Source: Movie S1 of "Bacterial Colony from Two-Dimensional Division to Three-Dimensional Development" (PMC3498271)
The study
The authors grow enterohemorrhagic Escherichia coli (EHEC) O157:H7 (ATCC 43888) from single cells on a thin layer of 1.5% LB-agar immersed in LB medium, inside a chamber made of two coverslips. They follow the micro-colonies by time-lapse phase-contrast and confocal microscopy, and ask how forces between the bacteria, and between the bacteria and the agar, shape the colony.

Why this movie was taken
It is a perturbation test. When micro-colonies were about to form dark centres, the culture chamber was tapped with a gentle click to disrupt them, and imaging was resumed immediately. It is a single greyscale view that appears to be phase contrast, with bacteria as dark rods; no fluorescence is visible. Images were taken every 0.1 s for 6 s; the file has 204 frames, of which about 70 are distinct, so many are repeats. No clock or scale bar is printed; the paper gives a bacterial length of about 2 µm.

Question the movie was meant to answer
How do bacteria, single or in groups, behave on the agar surface in the seconds after a micro-colony is disturbed?

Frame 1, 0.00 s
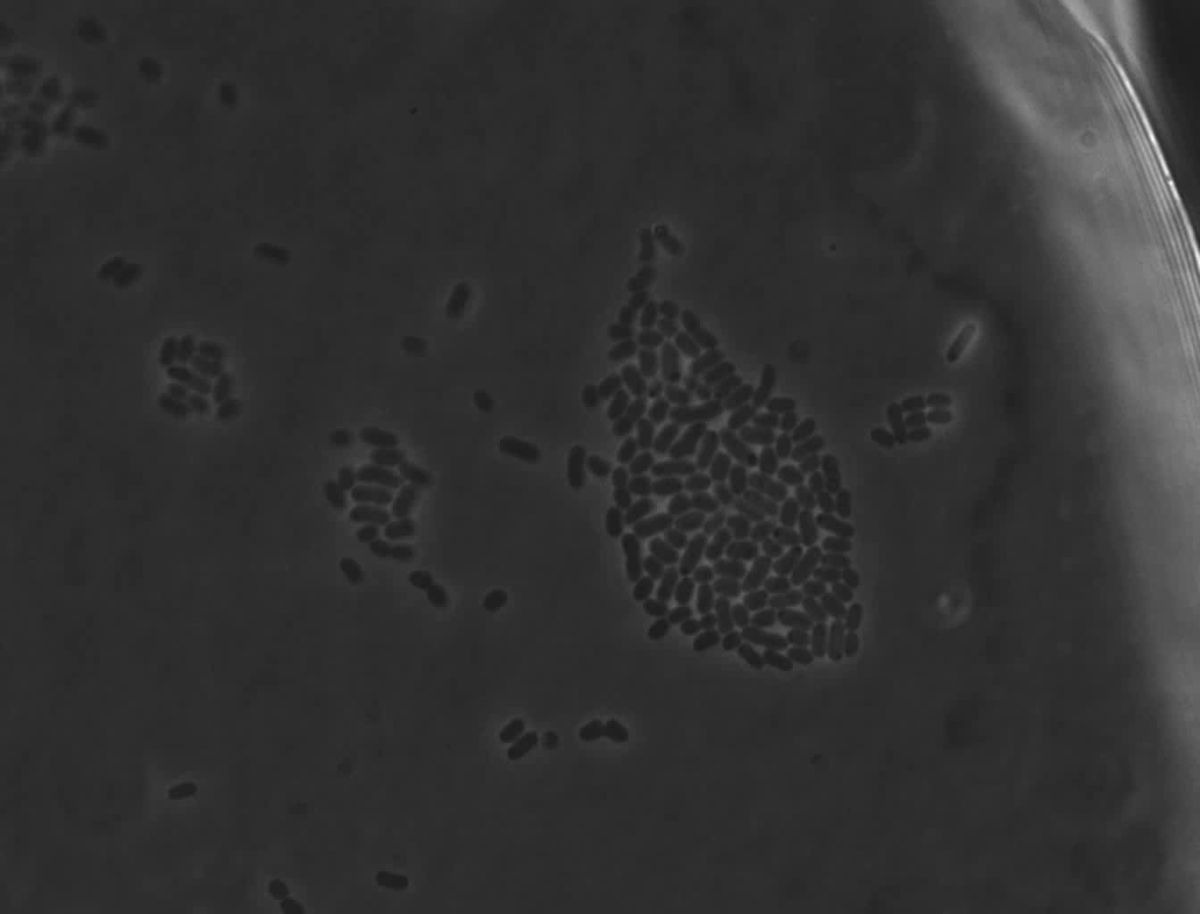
These are EHEC O157:H7 cells, rod-shaped bacteria growing on LB-agar under liquid medium. Each rod elongates and divides across its middle, so a single founder becomes a clonal patch. Daughters push on their neighbours as they lengthen, while adhesion to the agar and to each other resists spreading. In confined colonies generally, this growth pressure can eventually lift central cells into a second layer, probably what the "dark centres" represent. The gentle click tests how firmly cells are held: loosely held ones should drift, jiggle or swim, while anchored ones should stay put.

The largest micro-colony, well over a hundred cells, is still essentially one layer. Its rods lie flat, in small aligned groups at differing angles, with narrow gaps between them and no broad dark centre. Smaller clusters, constricted or paired cells and isolated rods surround it, consistent with colonies at different ages, though the tap may have scattered some. Most rods are in sharp focus, so they share the agar plane; a few blurred cells, and one bright-haloed rod beside the small cluster nearest the bright curved boundary, may sit at another height or be tilted. Growth is negligible over six seconds, so any movement will reflect attachment, fluid flow, Brownian motion or flagella, which one frame cannot distinguish.

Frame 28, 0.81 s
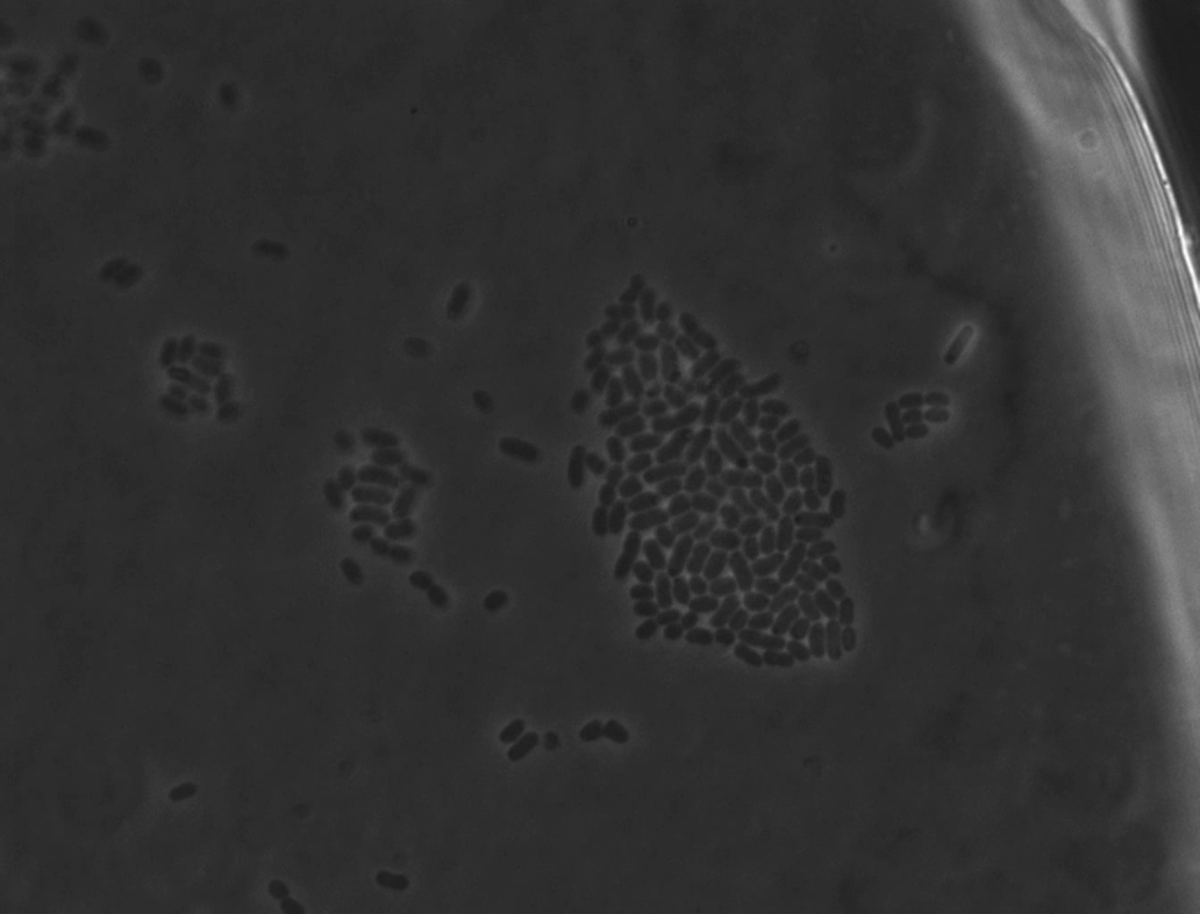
The disturbed large micro-colony is rearranging like a cohesive fluid. Its cells slide and turn past one another while most remain in contact, so neighbour cohesion seems to outlast their hold on the agar. Within the first 0.12 s its thin tail folds down onto the upper far flank, and about as many rods are there afterwards as before; only a small round particle that sat on the tail is left behind. The whole sheet then creeps away from the bright boundary by about a quarter of a cell length, and by 0.81 s a protruding rod on the shoulder has swung toward lying flat along the edge.

Most small clusters and isolated rods stay put, including the longer of two rods beside the moving flank, so neither stage drift nor uniform weak attachment explains this. In the partly visible cluster at the field's edge, a loose rod slides round the margin but stays beside its neighbours, again as if cohesion holds it. Growth is far too slow; residual flow, released packing stress or flagellar pushing remain possible. A blurred, haloed object drifts steadily past the colony, probably suspended above it, which suggests the liquid is still moving.

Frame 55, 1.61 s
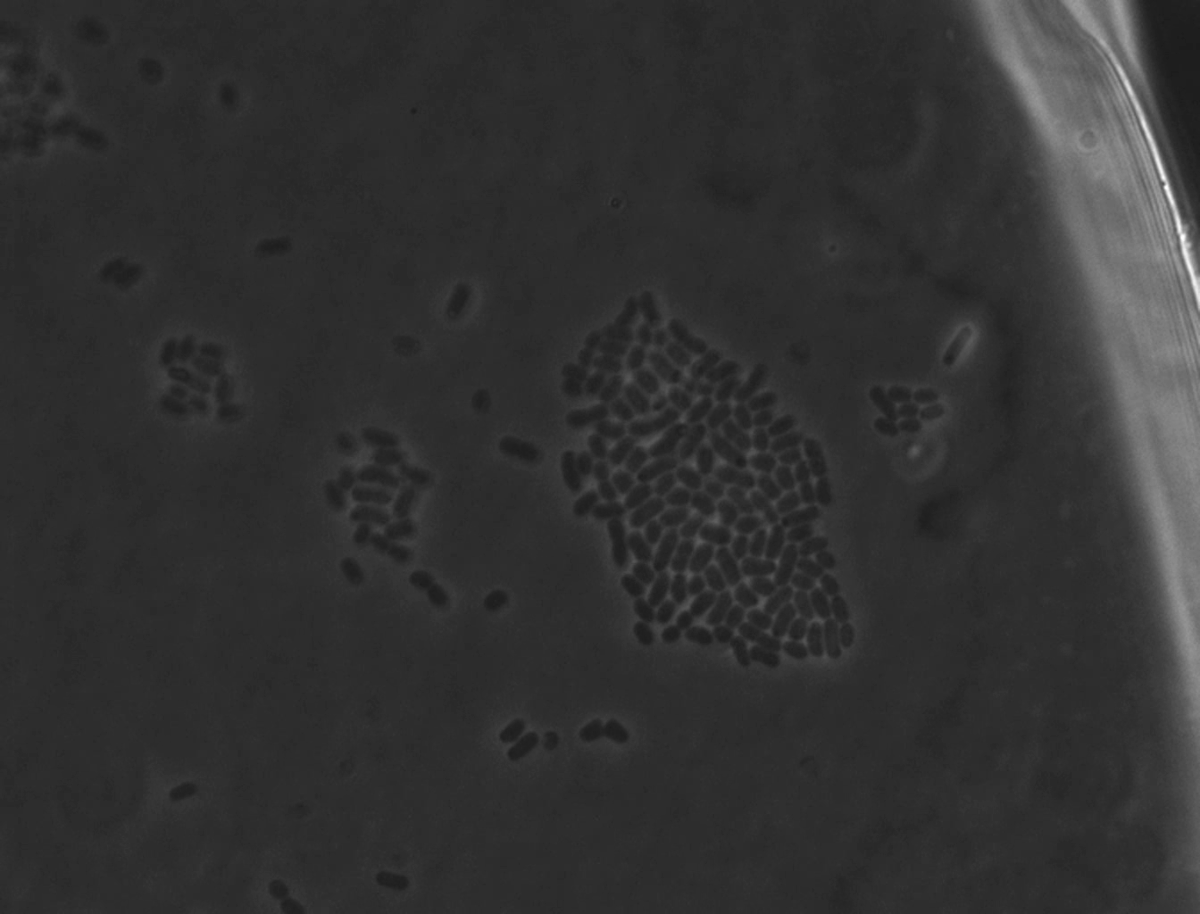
The micro-colonies keep rearranging without breaking up, so cohesion between cells still outlasts their grip on the agar. In the large colony, the tip sinks by about half a cell length and the upper part broadens away from the bright boundary, while the flank facing the boundary moves inward; the corner nearest the boundary shifts little and is probably better anchored. Two rods just off the far flank are reached by the advancing sheet and are nudged slightly outward rather than drawn in. The shoulder rod I described as lying down has swung outward again, so it is pivoting rather than settling.

The small cluster near the boundary, quiet earlier, folds within about a tenth of a second, near 1.1 s: its trailing rod tucks in beneath the others, so a drawn-out group becomes more compact. Cohesion between so few cells could favour this, although something must have loosened their hold. The haloed rod beside it barely moves, and the suspended object drifts toward it. Such uneven, local motion argues against a uniform current, leaving local eddies, flagellar pushing or cohesion acting where grip fails. In the cluster at the field's edge, the loose rod moves on round the margin and merges with its neighbours.

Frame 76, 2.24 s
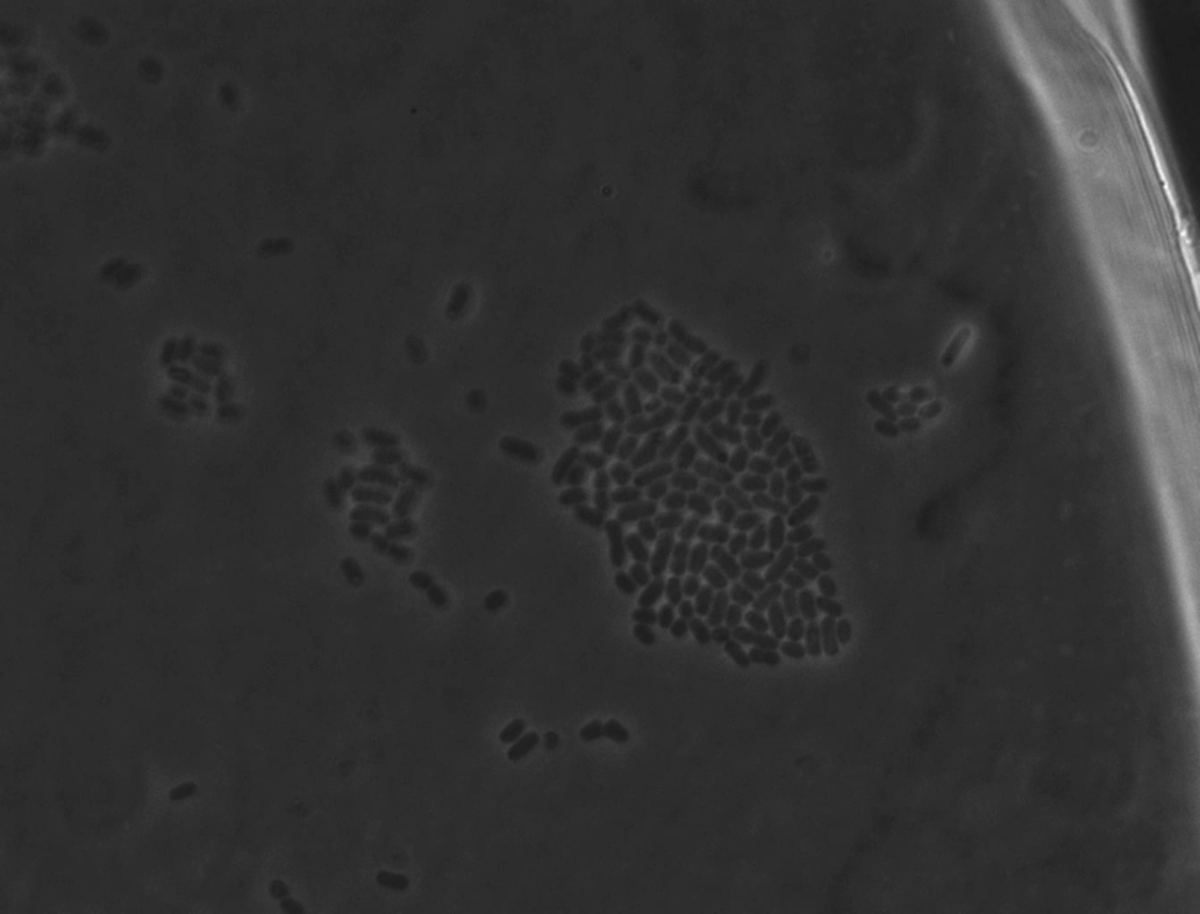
The large micro-colony is still flowing as a connected single layer, with the most freedom at its edges. The two rods that made a raised V at its tip fold down into a flatter cap, and rods that lined the flank facing the boundary give way to rods pointing outward. On the opposite flank, the two rods the sheet had just reached are packed into its margin and carried outward with it, toward a nearby isolated rod, which does not move. Such large, neighbour-linked turns in about half a second are probably too fast for Brownian rotation in a crowded sheet, so residual flow or flagellar pushing, passed on through cell contacts, remains likelier.

The suspended object drifts across the small cluster near the boundary, which keeps nearly the same arrangement. The object therefore probably lies at another height, and its overlap explains the cluster's altered contrast. One faint, out-of-focus cell between the colonies turns, suggesting loose attachment, while most in-focus single cells and the two mid-sized clusters barely change, so firm anchoring persists beside the moving sheet.

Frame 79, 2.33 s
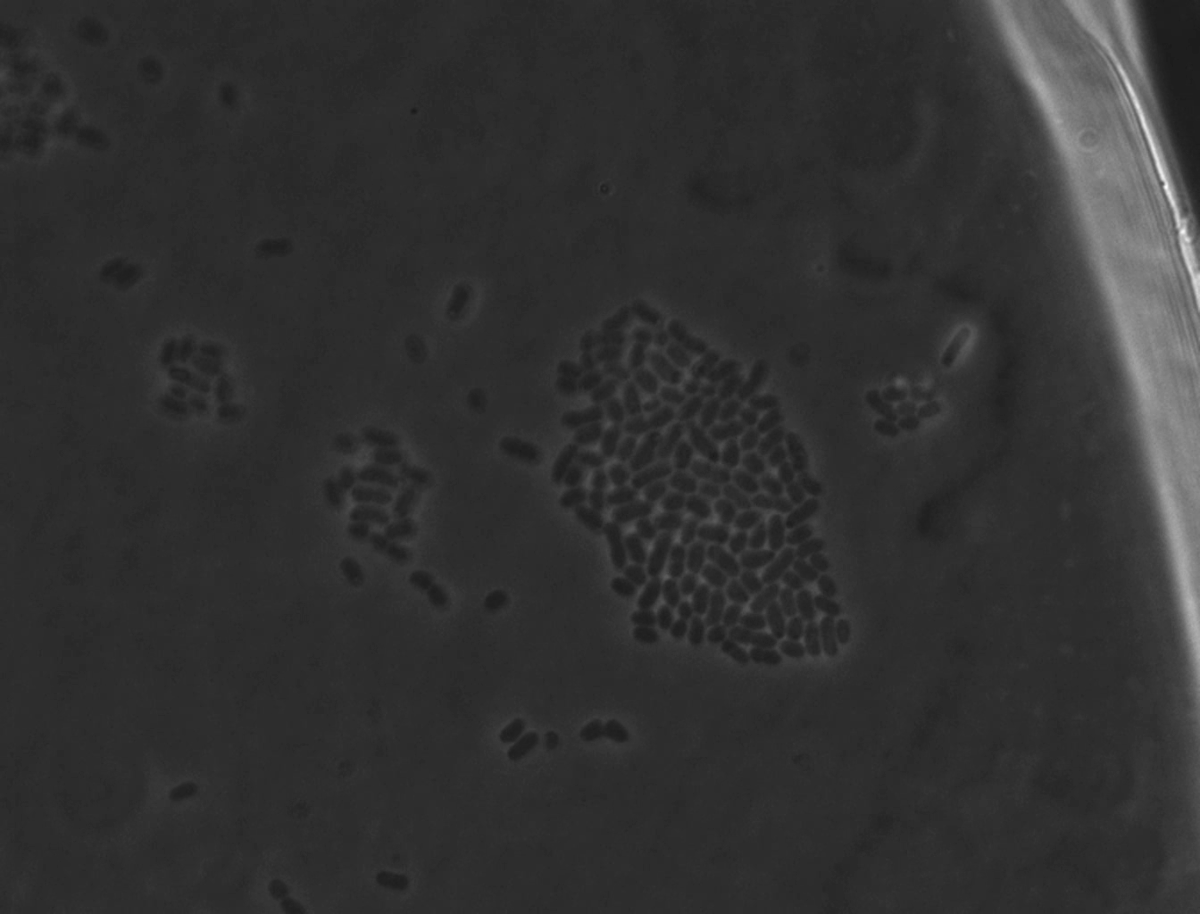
The large micro-colony keeps rearranging even within a tenth of a second, and most strongly at its margin. On the flank facing the boundary, a rod that pointed outward swings to lie along the edge, reversing part of the change I noted there. At the opposite lower corner, a few end cells also turn and repack. The cap and overall outline hold, so this is probably pivoting by loosely gripped edge cells against cohesive neighbours, not spreading.

In the small cluster, bright spots now lie over two upper cells, just where the suspended object's steady path should have carried it, while the cells beneath keep their places. They are therefore overlap from the passing object, not cells tipping off the agar. A tiny particle above the gap between the colonies, almost still for the first two seconds, shifts by about half a cell length and changes contrast. So sudden a start after such stillness points to a local current rather than Brownian motion. Most isolated in-focus cells stay anchored.

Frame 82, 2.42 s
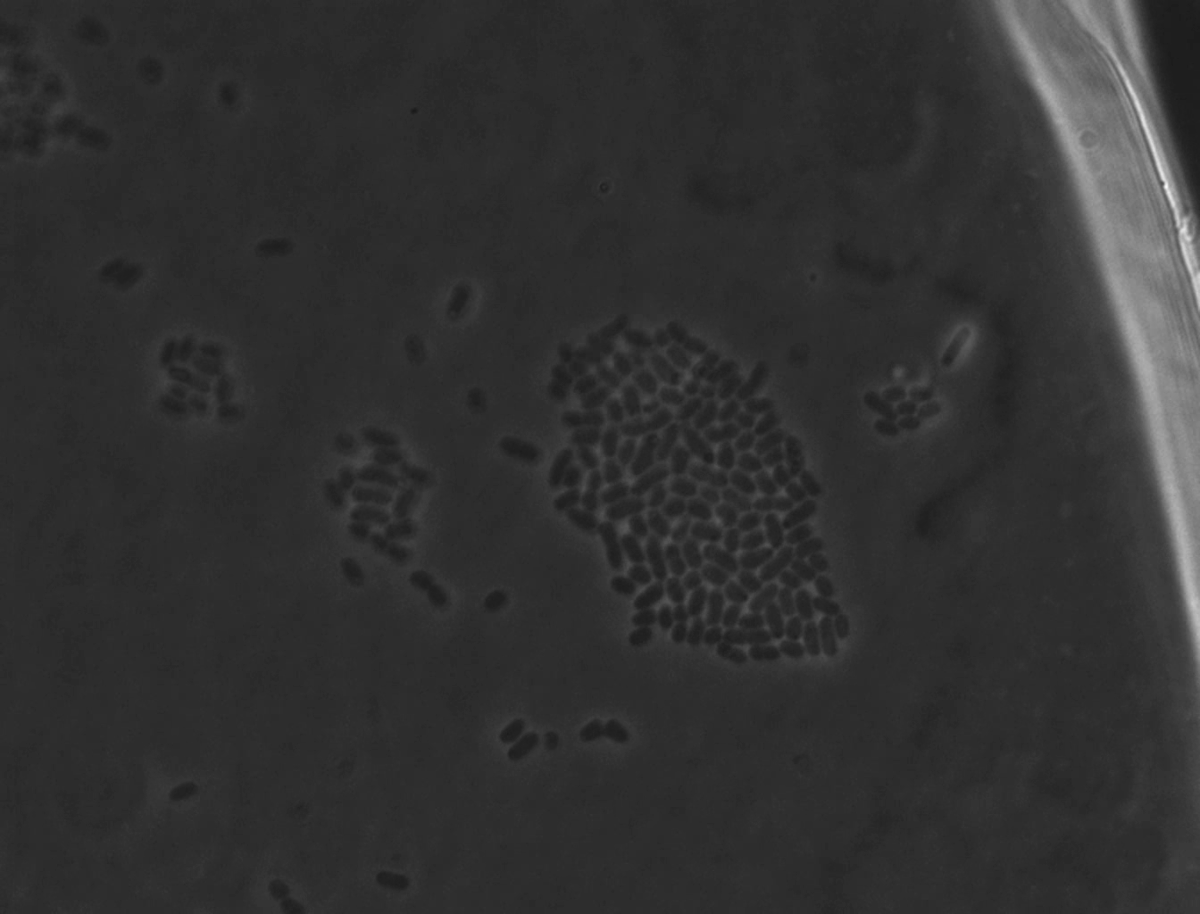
The large micro-colony's loosely held tip now gives way: cells at its summit sink into the sheet while the shoulder away from the bright boundary bulges outward, leaving a broader, blunter, slightly notched cap. That flank also slides outward by a fraction of a cell width, and the end cells at its lower corner repack again. The flank facing the boundary, including its outward-pointing shoulder rod, changes much less. Cells thus move together on one side while remaining in contact, as in a cohesive sheet gripping the agar unevenly. The nearby isolated rods stay fixed, so a local push, from an eddy or flagella, is likelier than drift of the whole field.

In the small cluster, the bright spots have moved on with the suspended object, leaving the upper cells dark and flat beneath. The tiny particle moves another half a cell length the same way, toward the colony. In the same tenth of a second the inner edge of the bright boundary steps back from the colony faster than before, by about a third of a cell length, while its outer line stays still. The boundary, probably a liquid or agar edge, and the particle therefore shift just as the sheet speeds up, which favours redistributing liquid as one driver without proving it.

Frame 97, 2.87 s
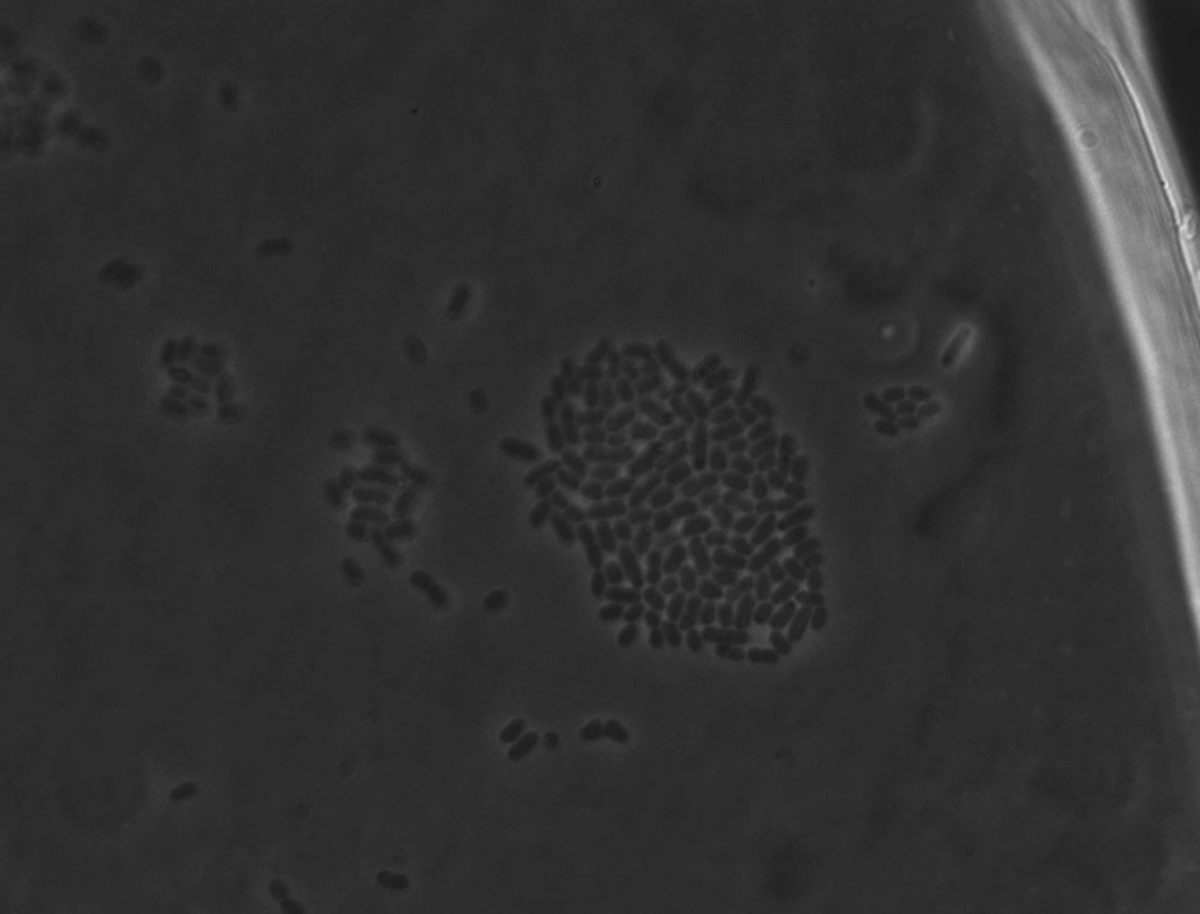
The large micro-colony is now rearranging faster than at any time so far, shifting almost as a whole away from the bright boundary by about half a cell length, still held together by cell-to-cell contact. The middle of its far flank bulges first, until its edge cells reach the isolated rod there. The corner nearest the boundary follows, moving inward by more than half a cell length near 2.75 s, and its cells part around a small gap. The tip keeps sinking, so the sheet becomes shorter and blunter without changing its area measurably. This weakens my view that the end opposite the tip is well anchored: its grip also yields. The contacted rod hardly moves, so its hold on the agar probably exceeds the push it receives. The inner edge of the bright boundary finishes most of its retreat early in this interval, but the corner gives way after that has slowed, so flow may trigger yielding while released packing stress, cohesion or flagellar pushing carry it on.

In the mid-sized cluster, one lower-edge rod pivots while most neighbours stay put. The small cluster near the boundary keeps its arrangement as the bright spot leaves it and its ring widens, as expected of a suspended object changing height.

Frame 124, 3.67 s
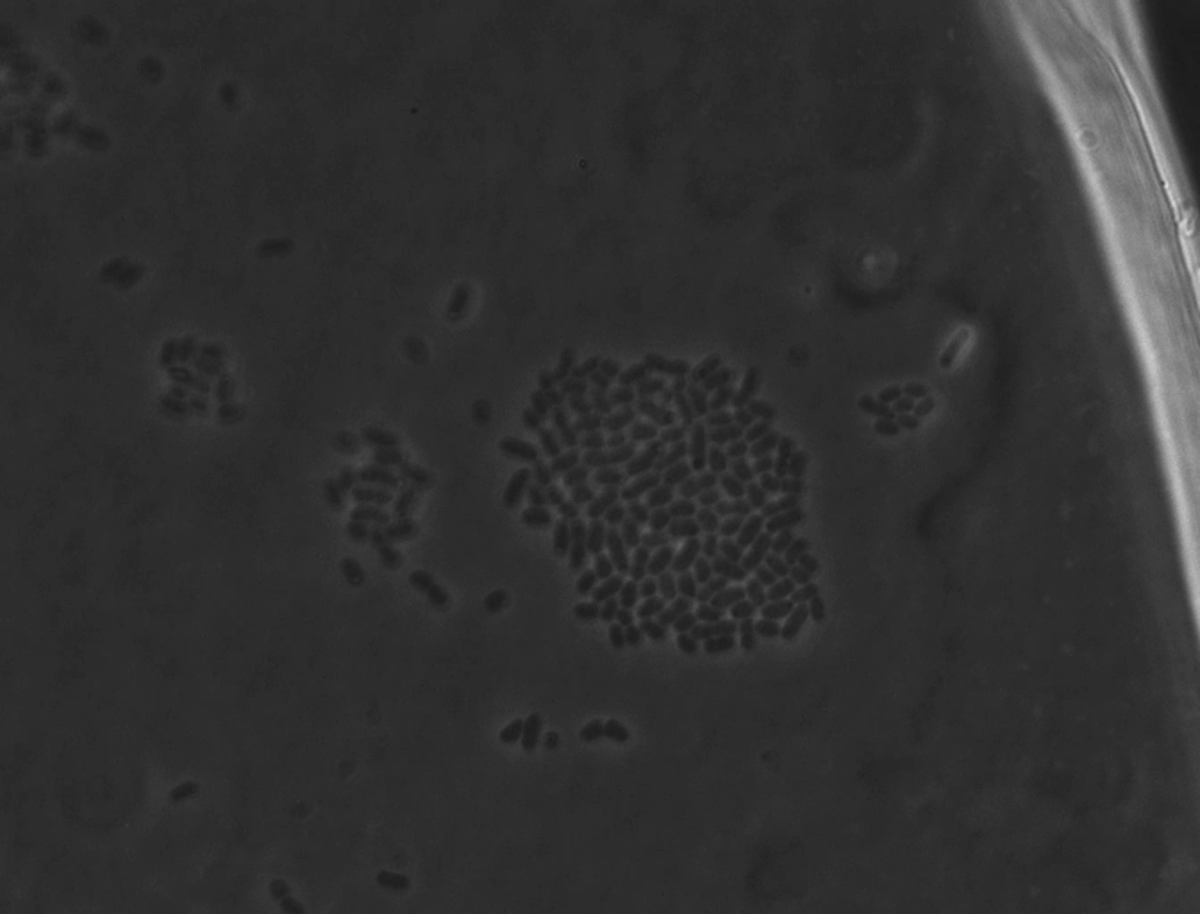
The large micro-colony keeps flowing away from the bright boundary, and the movement closes defects rather than opening them. Within about 0.25 s, cells at the near-boundary corner pull in and fill the gap there. The far flank then bulges further, its edge cells packing around and sliding past the isolated rod they reached, which stays put and now sits in the margin. The tip flattens mostly in the last 0.15 s, so the sheet yields in bursts, as crowded cells would if individual holds gave way in turn.

A long dark rod in the upper interior keeps its position while neighbours shift, so anchoring probably varies cell by cell within the sheet.

Below the colony, one rod of a small group, still until now, turns by about a third of a right angle and jumps about half a cell length toward the colony in a single step between 3.13 and 3.28 s, while its companions barely move. Both its ends move, so it is not simply pivoting about one attached pole; its hold probably failed suddenly and then caught again, under flagellar pushing or a local eddy. The small cluster near the boundary shifts slightly and repacks, as the suspended object moves away from it.

